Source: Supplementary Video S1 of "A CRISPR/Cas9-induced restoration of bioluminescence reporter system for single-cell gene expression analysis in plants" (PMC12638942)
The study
The authors test a way to follow a luciferase reporter in single plant cells. Arabidopsis line #28-3 carries, in its genome, luciferase inactivated by a 26-bp insertion (CaMV35S::LUC40Ins26bp). Gold particles deliver CRISPR/Cas9 plasmids targeting the insertion into some cells; small indels there could put the gene back in frame.

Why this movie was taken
To compare that approach with conventional transient transfection. Left: #28-3 leaves bombarded with CRISPR/Cas9 constructs. Right: wild-type Col-0 leaves bombarded with an active luciferase plasmid (CaMV35S::LUC+). Detached leaves float on luciferin medium in constant darkness. A bright-field image opens the movie; afterwards white is bioluminescence, imaged hourly (exposure 150 s left, 60 s right; display range 1920–2200). The printed number is hours after transfection. Scale bars 10 mm.

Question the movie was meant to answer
When and where does bioluminescence appear in each set of leaves, and how does it change over time?

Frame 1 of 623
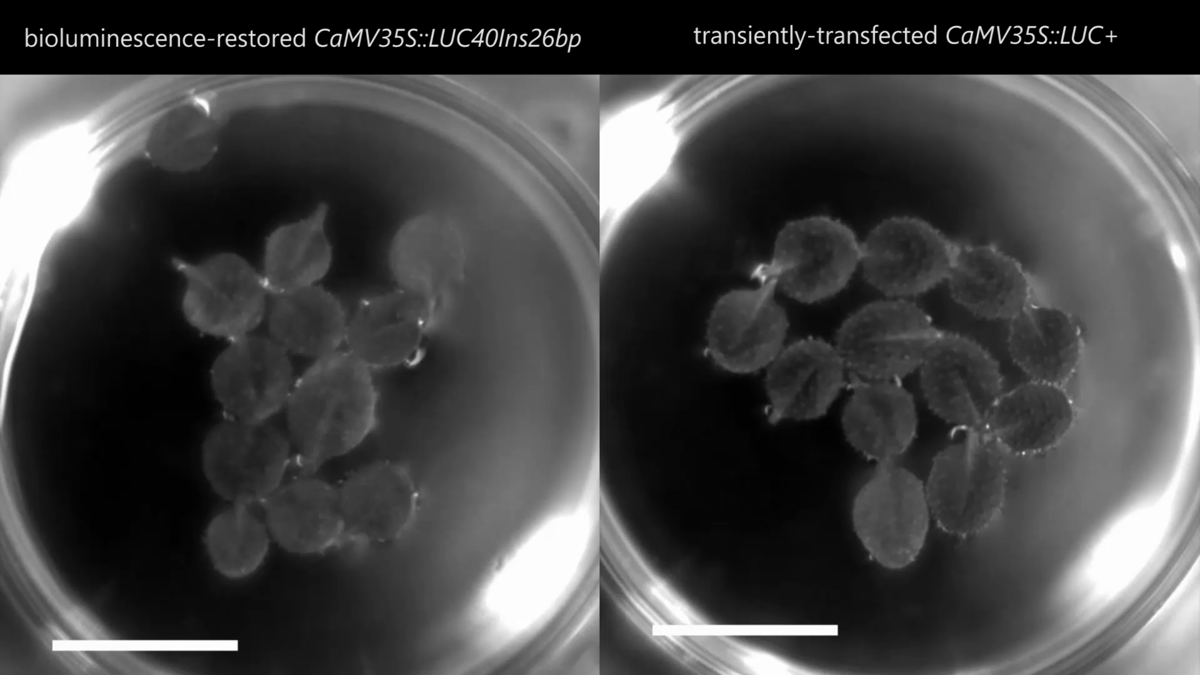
Each dish holds about a dozen detached Arabidopsis leaves, whose epidermal and mesophyll cells stay alive while floating on luciferin medium. A cell glows only if it makes working luciferase, which oxidises luciferin using ATP and oxygen. Because the enzyme is generally short-lived when luciferin is present, the light should roughly follow recent synthesis and also depend on the cell's energy state.

In the #28-3 leaves, every cell carries the 35S-driven gene, but the 26-bp insertion shifts its reading frame. A cell hit by a gold particle must first make Cas9 and guide RNA, cut the insertion, and repair the break by error-prone end joining. An indel such as +1 or −2 bp could restore the frame, leaving a permanent chromosomal reporter. Wild-type cells instead receive plasmids that can be transcribed as soon as they reach the nucleus, but such copies are usually lost or silenced. One would therefore expect earlier, stronger light from the plasmid and later, rarer, steadier light from edited cells.

For now the leaves look intact, with flat blades, visible midribs and some petioles, and no obvious bombardment damage at this scale. This bright-field view shows reflected light, so it cannot tell which cells were hit or are expressing luciferase.

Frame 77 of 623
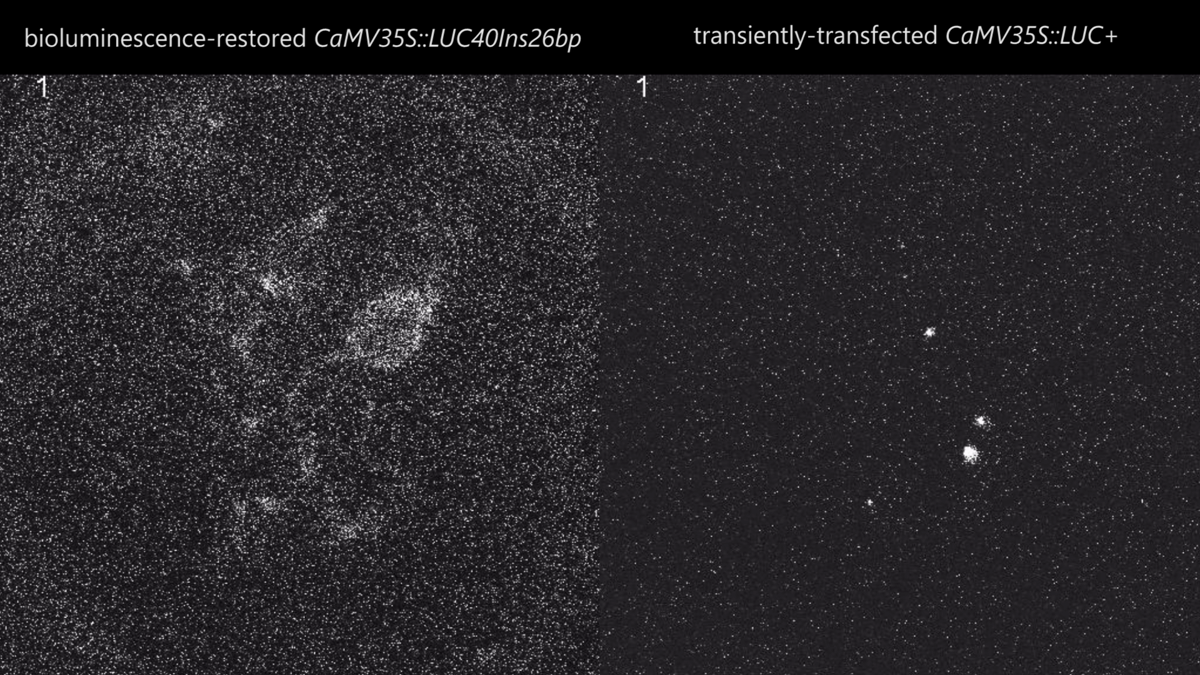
Within about an hour of bombardment, a few wild-type cells have probably already transcribed the LUC+ plasmid and translated working luciferase. Four compact sources shine, the brightest at the base of one leaf, others near leaf bases and one near a blade margin, while most leaves are still dark. Cells that received more plasmid in the nucleus may simply have crossed the detection limit first. The brightest source is wider than a single leaf cell, so it could be several hit cells or one cell's light scattered by tissue and optics.

The #28-3 leaves show no comparable point source, as expected if cutting, repair and new synthesis take longer. Instead, one whole blade and some petioles and leaf junctions glow faintly, too diffusely for sparse edited cells. The wild-type blades, also just bombarded and put in darkness, show almost none of this glow even when their shorter exposure is allowed for. Chlorophyll delayed fluorescence or a general wound emission is therefore unlikely to be the main source. Weak leaky luciferase from the out-of-frame gene fits better, and the same glow appears in the study's #28-3 control dishes that received no working editing mixture.

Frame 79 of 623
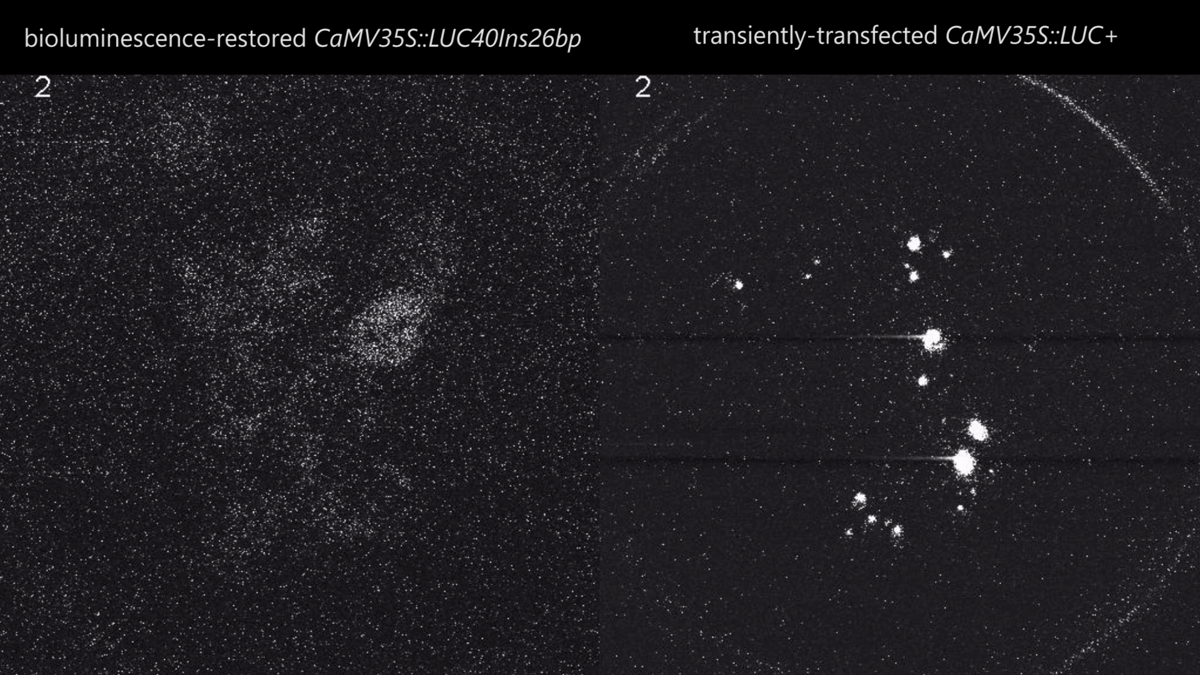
Over this hour many more wild-type cells have crossed the detection limit, and the early ones have made far more luciferase. The four sources have become at least fifteen across several leaves, and the first few are now so bright that their size and streaks reflect camera saturation and scatter, not cell dimensions. Transcripts are probably accumulating from plasmid in many nuclei at once, with cells differing in copies delivered, uptake into the nucleus and recovery from the hit. The new points are separate, as expected for independently hit cells rather than a signal spreading between neighbours.

The #28-3 leaves still show no point source, so no edited cell has yet made detectable luciferase. The same blade keeps its diffuse glow, while the petiole and junction spots have faded, which may be a brief wound-related part of the emission dying down. The blade glow persisting in darkness for a second hour, with the wild-type blades still nearly dark, continues to favour low leaky luciferase activity.

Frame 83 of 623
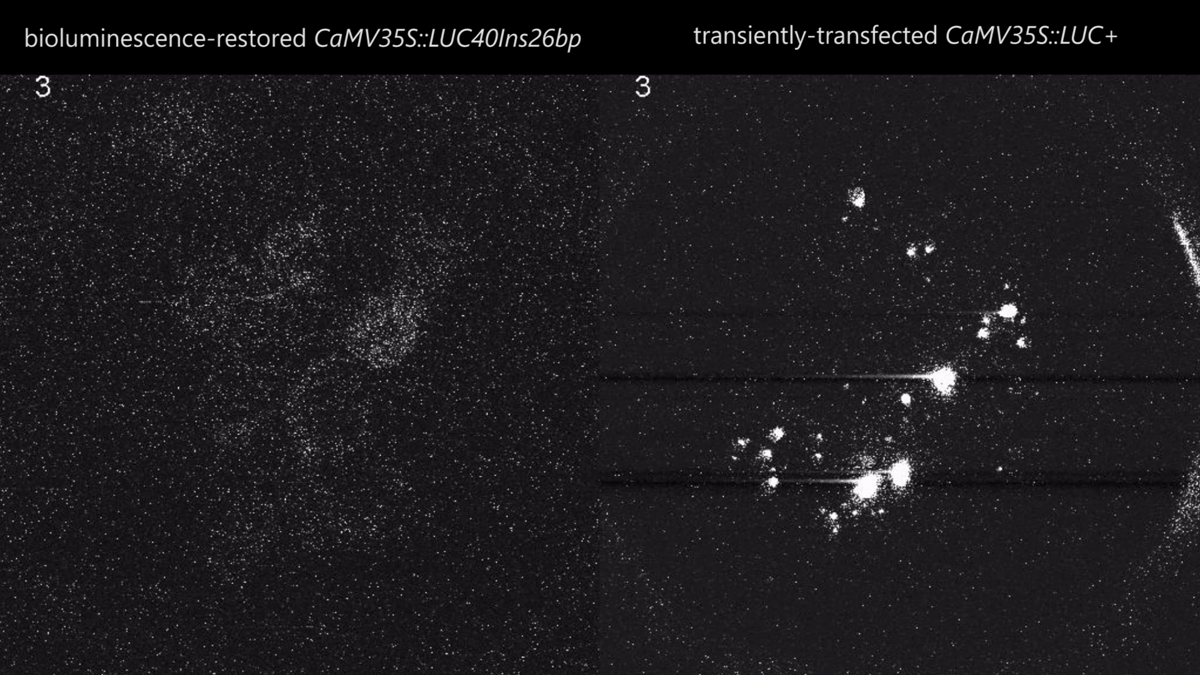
The transfected wild-type cells are building up luciferase fast, and new ones are still joining them. The leaves have turned together on the medium by roughly 50 degrees clockwise, so most apparently relocated points are the same cells. Followed through that turn, the early strong sources have brightened further, and two more are now bright enough to streak the camera. At least ten further sources have crossed the detection limit, taking the count from about twenty to at least thirty, often close to strong sources, and the light from the dish nearly doubles. So this hour brings both gain in cells already on and recruitment of later ones. Each nucleus is probably still transcribing its plasmid copies while earlier mRNA is translated. Some cells change little, perhaps because they received less DNA or were injured. The strongest sources are saturated, so their true rise is hidden.

The #28-3 leaves still have no point source. My earlier focus on one blade was too narrow, since several leaves glow faintly. This fits a low, tissue-wide emission such as leaky luciferase rather than isolated edited cells. The glow weakens from 2 to 3 h, most clearly in the brightest blade.

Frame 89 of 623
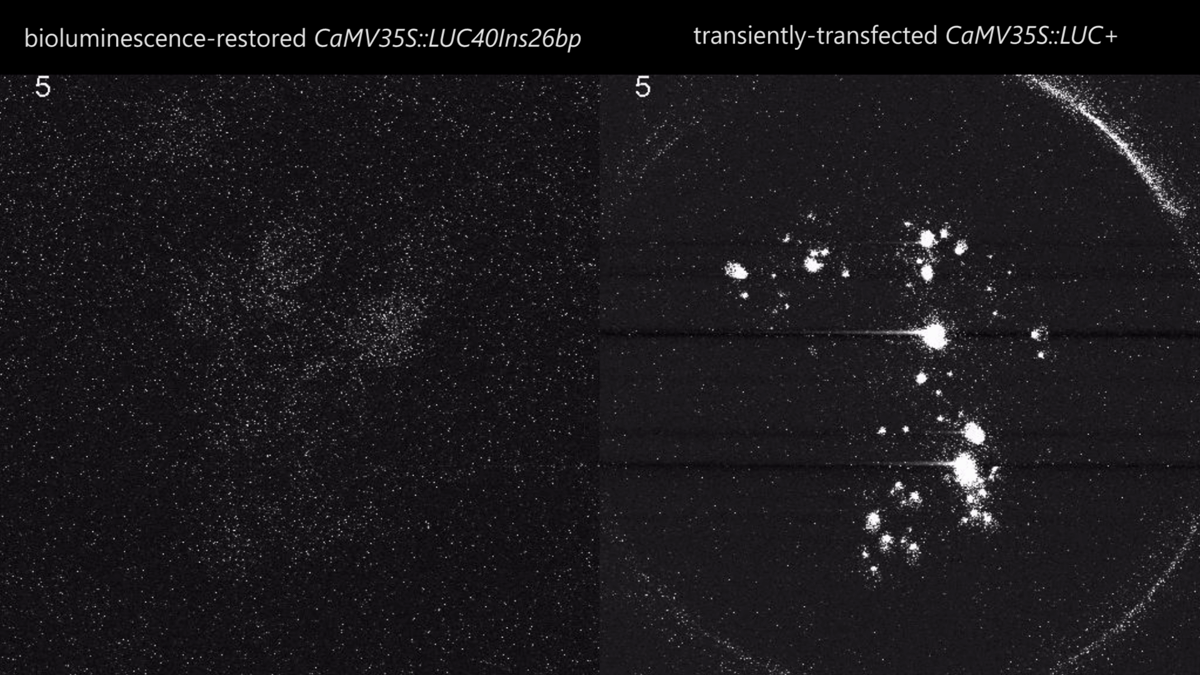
More wild-type cells are joining in, and many of the moderate ones are still gaining luciferase, while the strongest show no clear further rise. The floating leaves have turned back by roughly 50 degrees, undoing the earlier turn. Allowing for that, the separate glowing sources have gone from at least thirty to more than forty, with faint newcomers around established sources and a pair on a formerly almost dark leaf that appears and then brightens. Late cells probably received fewer plasmid copies, or DNA that reached the nucleus more slowly, so their enzyme takes longer to become detectable. The brightest cells may be nearing a balance between synthesis and loss of luciferase, but saturation prevents a firm reading.

The #28-3 leaves still have no point source five hours after transfection, so any editing has not yet produced detectable enzyme. Their diffuse glow is weakening, clearest in the formerly brightest blade. A stock of leaked luciferase that built up before luciferin was supplied, and is now being inactivated as it works, would fade like this; in plants, firefly luciferase is known to lose activity once luciferin is present [PMC6613265].

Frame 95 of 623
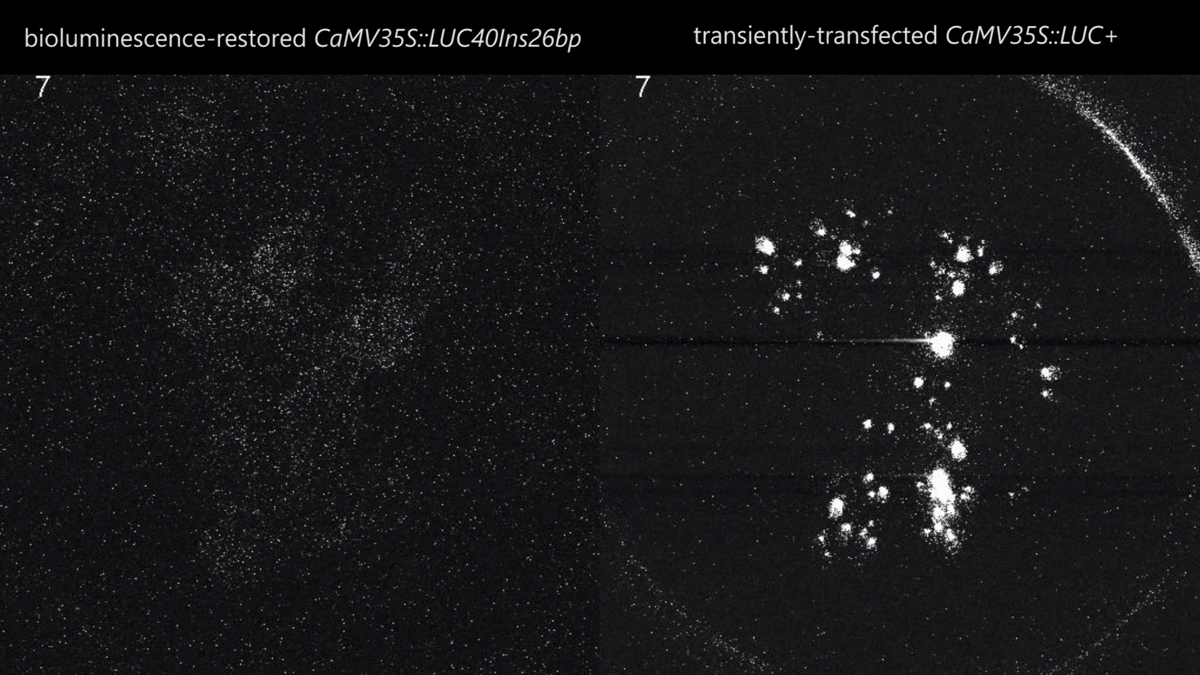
The transfected wild-type cells are falling out of step: one of the earliest strong sources now seems to be losing luciferase activity while weaker cells still gain it. Between 5 and 7 hours the camera streak from the brightest source in the lower leaf cluster shrinks steadily and nearly vanishes. Because its core is saturated, the streak is the better clue to its output. The other very bright source keeps its streak, so a dish-wide loss of luciferin or oxygen is unlikely. In the declining cells, synthesis has probably dropped below enzyme loss, through plasmid loss, reduced transcription or bombardment injury. Meanwhile several moderate points strengthen, and a few faint ones emerge beside established sources and on an outlying, previously dark area, consistent with slower plasmid expression.

The #28-3 leaves still have no point source at seven hours. Their brightest blade has dimmed toward the level of its neighbours, so the diffuse emission continues to wane without evidence of edited cells.

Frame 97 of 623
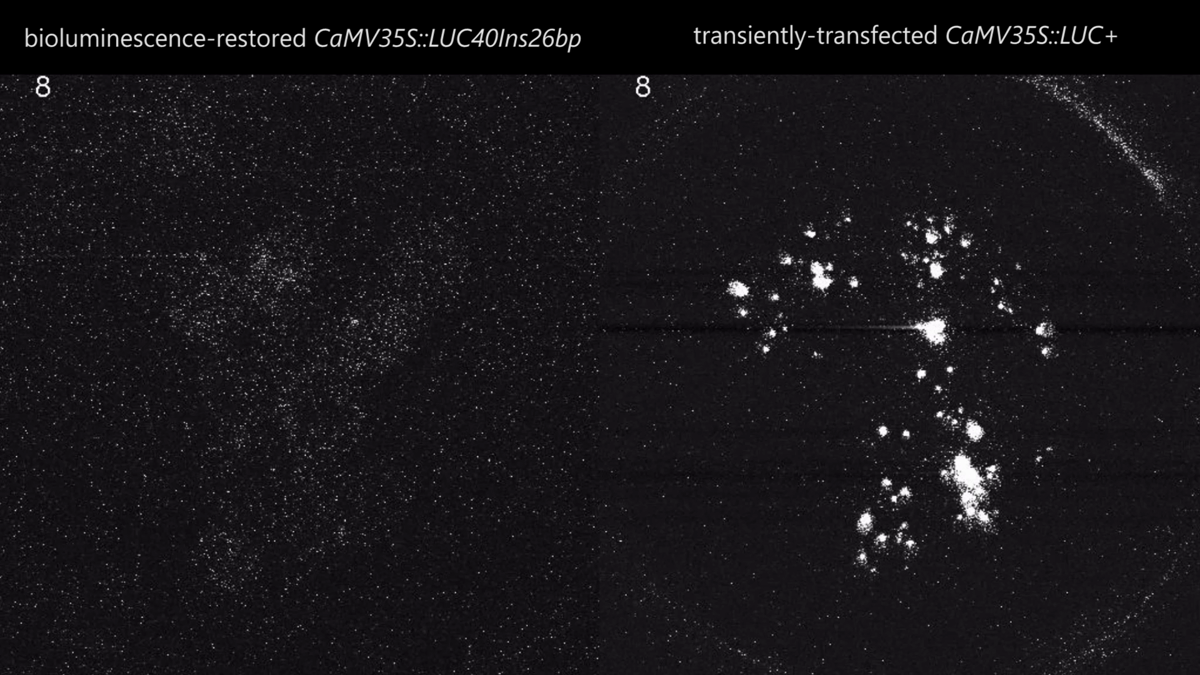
The first edited cell may now be making working luciferase. At eight hours, one #28-3 leaf shows a small, compact spot standing out from its dim blade, where none was distinguishable from noise an hour earlier. A cell that has cut the insertion, repaired it in frame and translated the restored transcript would look like this: a single point, weak because the enzyme probably comes from only one or a few chromosomal copies. One point is not proof, however. In the study's control dish, #28-3 leaves given a nonsense CRISPR/Cas9 mixture also show a lasting compact point from about 5 h, so several such points would be needed before I would call it editing. The diffuse glow elsewhere changes little.

In the wild-type leaves, the transfected cells are close to a plateau. After a further turn of roughly 10 degrees, nearly every source can be matched to an earlier one, with few clear newcomers, so the main wave of plasmid expression onset has probably slowed. The lower cluster has now lost its streak, extending its decline, while the other strongest source keeps its own, again pointing to cell-specific loss rather than shortage of luciferin.

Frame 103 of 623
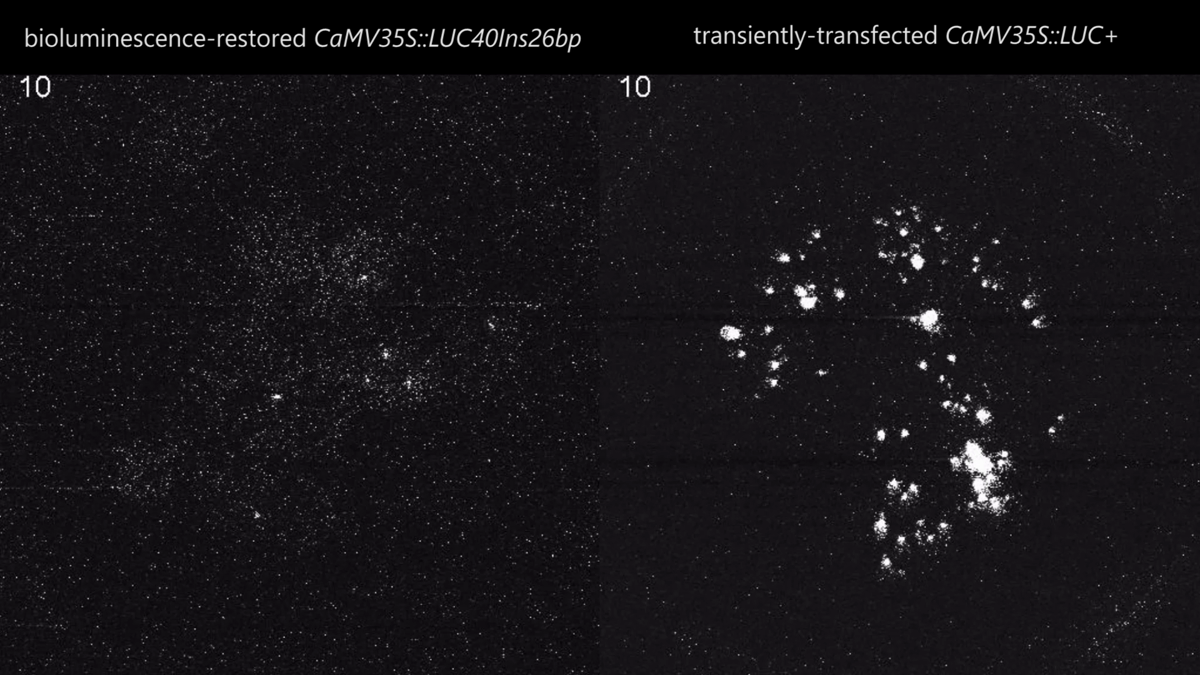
Editing now looks likely: several #28-3 cells are making working luciferase. The weak point seen at 8 h persists in the same leaf and is clearer by 10 h, once the leaves' clockwise turn of roughly 35–40 degrees is allowed for. Two others already detectable at 9 h also persist, and by 10 h about seven points lie across separate leaves. The matching #28-3 controls have at most about two at this time, so most of these cells have probably cut and repaired the insertion in frame, then built up enzyme from the 35S-driven gene. The lag of about seven hours behind the plasmid fits these extra steps, while the dimness fits few chromosomal templates, though recent onset could also explain it.

Among wild-type cells, loss has begun to outweigh gain. A newcomer in the lower-left leaf strengthens, but from 8 to 10 h the saturated area shrinks by about a third and the recorded light falls by about a tenth. The strongest source's camera streak shortens steadily, so its output is now falling too. My argument that it was holding steady therefore no longer applies; the mixed changes still favour cell-specific loss over dish-wide luciferin shortage.

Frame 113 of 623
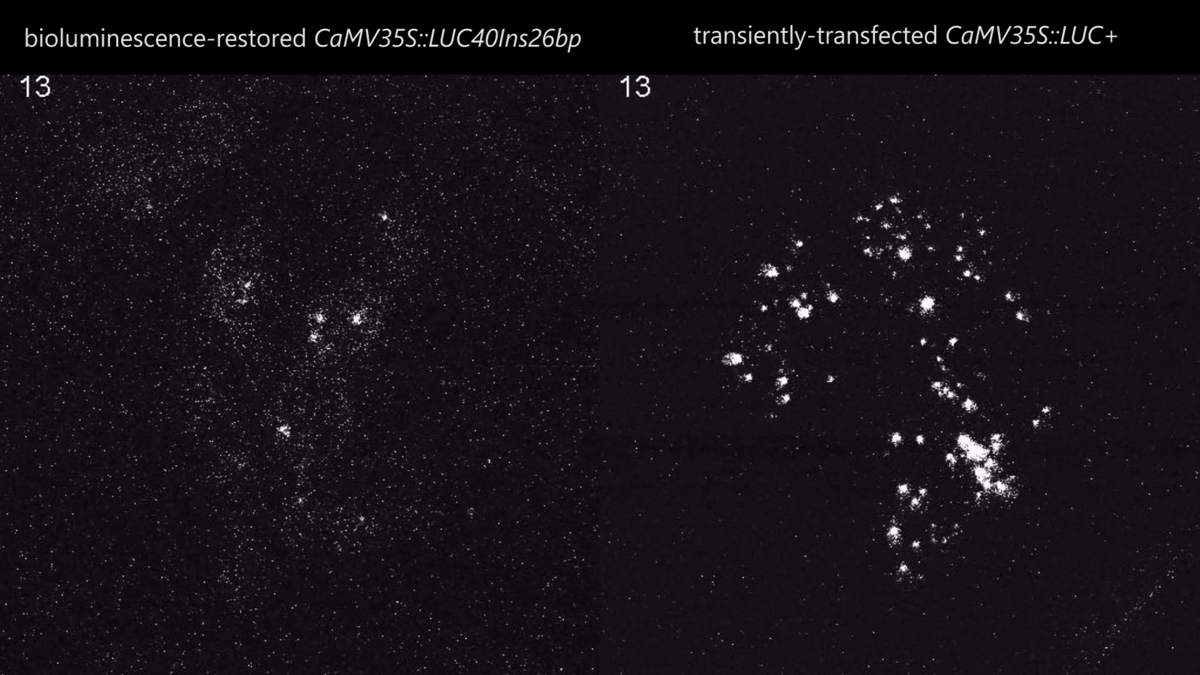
The two dishes are now moving in opposite directions: edited cells are gaining luciferase while most plasmid-transfected cells are losing it. Once the leaves' turn is allowed for, the main #28-3 points from 10 h persist and several are brighter by 13 h, notably the close group near the centre of the dish. About nine points now stand out across separate leaves. Their in-frame genes are probably still being transcribed, with mRNA and enzyme building up, while other cells complete repair later. The diffuse blade glow persists, so its decline seems to have stalled.

In the wild-type leaves, the strongest source has lost its streak, the lower cluster is shrinking into separate sources, and several weak cells have nearly vanished, including some in the lower-left leaf. Loss now clearly exceeds gain. Falling plasmid transcription fits best, but so broad a decline weakens my case for purely cell-specific loss; luciferin depletion or a shared change in leaf physiology remains possible.

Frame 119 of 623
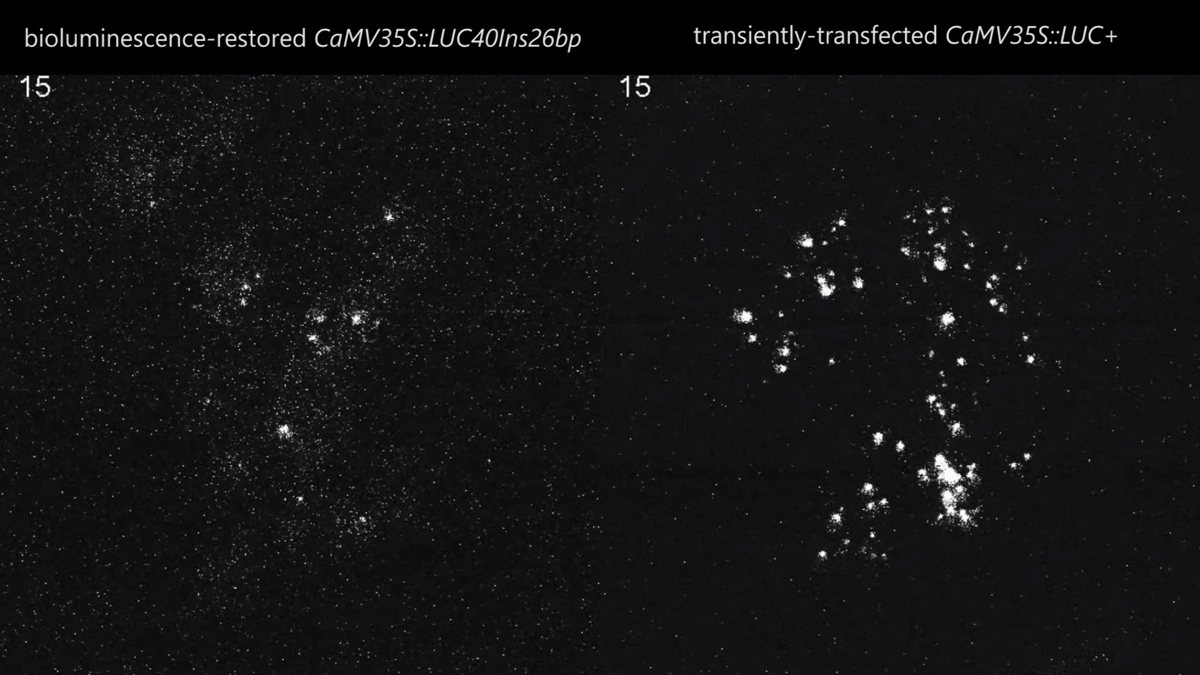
Edited cells are sustaining luciferase production, but not all at the same level. The #28-3 leaves barely move in these two hours, so the points can be followed directly. One isolated cell below the central group and another in the leaf above it strengthen by 15 h, while one of the central group weakens. Close companions now stand out beside the point in the left-hand blade, possibly additional edited cells reaching detection. Restoring the frame should be permanent, so a dimming cell need not have lost its edit; transcription, cell health or photon noise could lower its signal.

In the wild-type leaves, which turn about 15 degrees clockwise, nearly all sources persist but the lower cluster and the strong central source shrink modestly. Just below that source, one of two neighbours fades almost to background while the other holds. Such divergence favours plasmid loss, reduced transcription or injury in individual cells, although a slower shared decline could still underlie it.

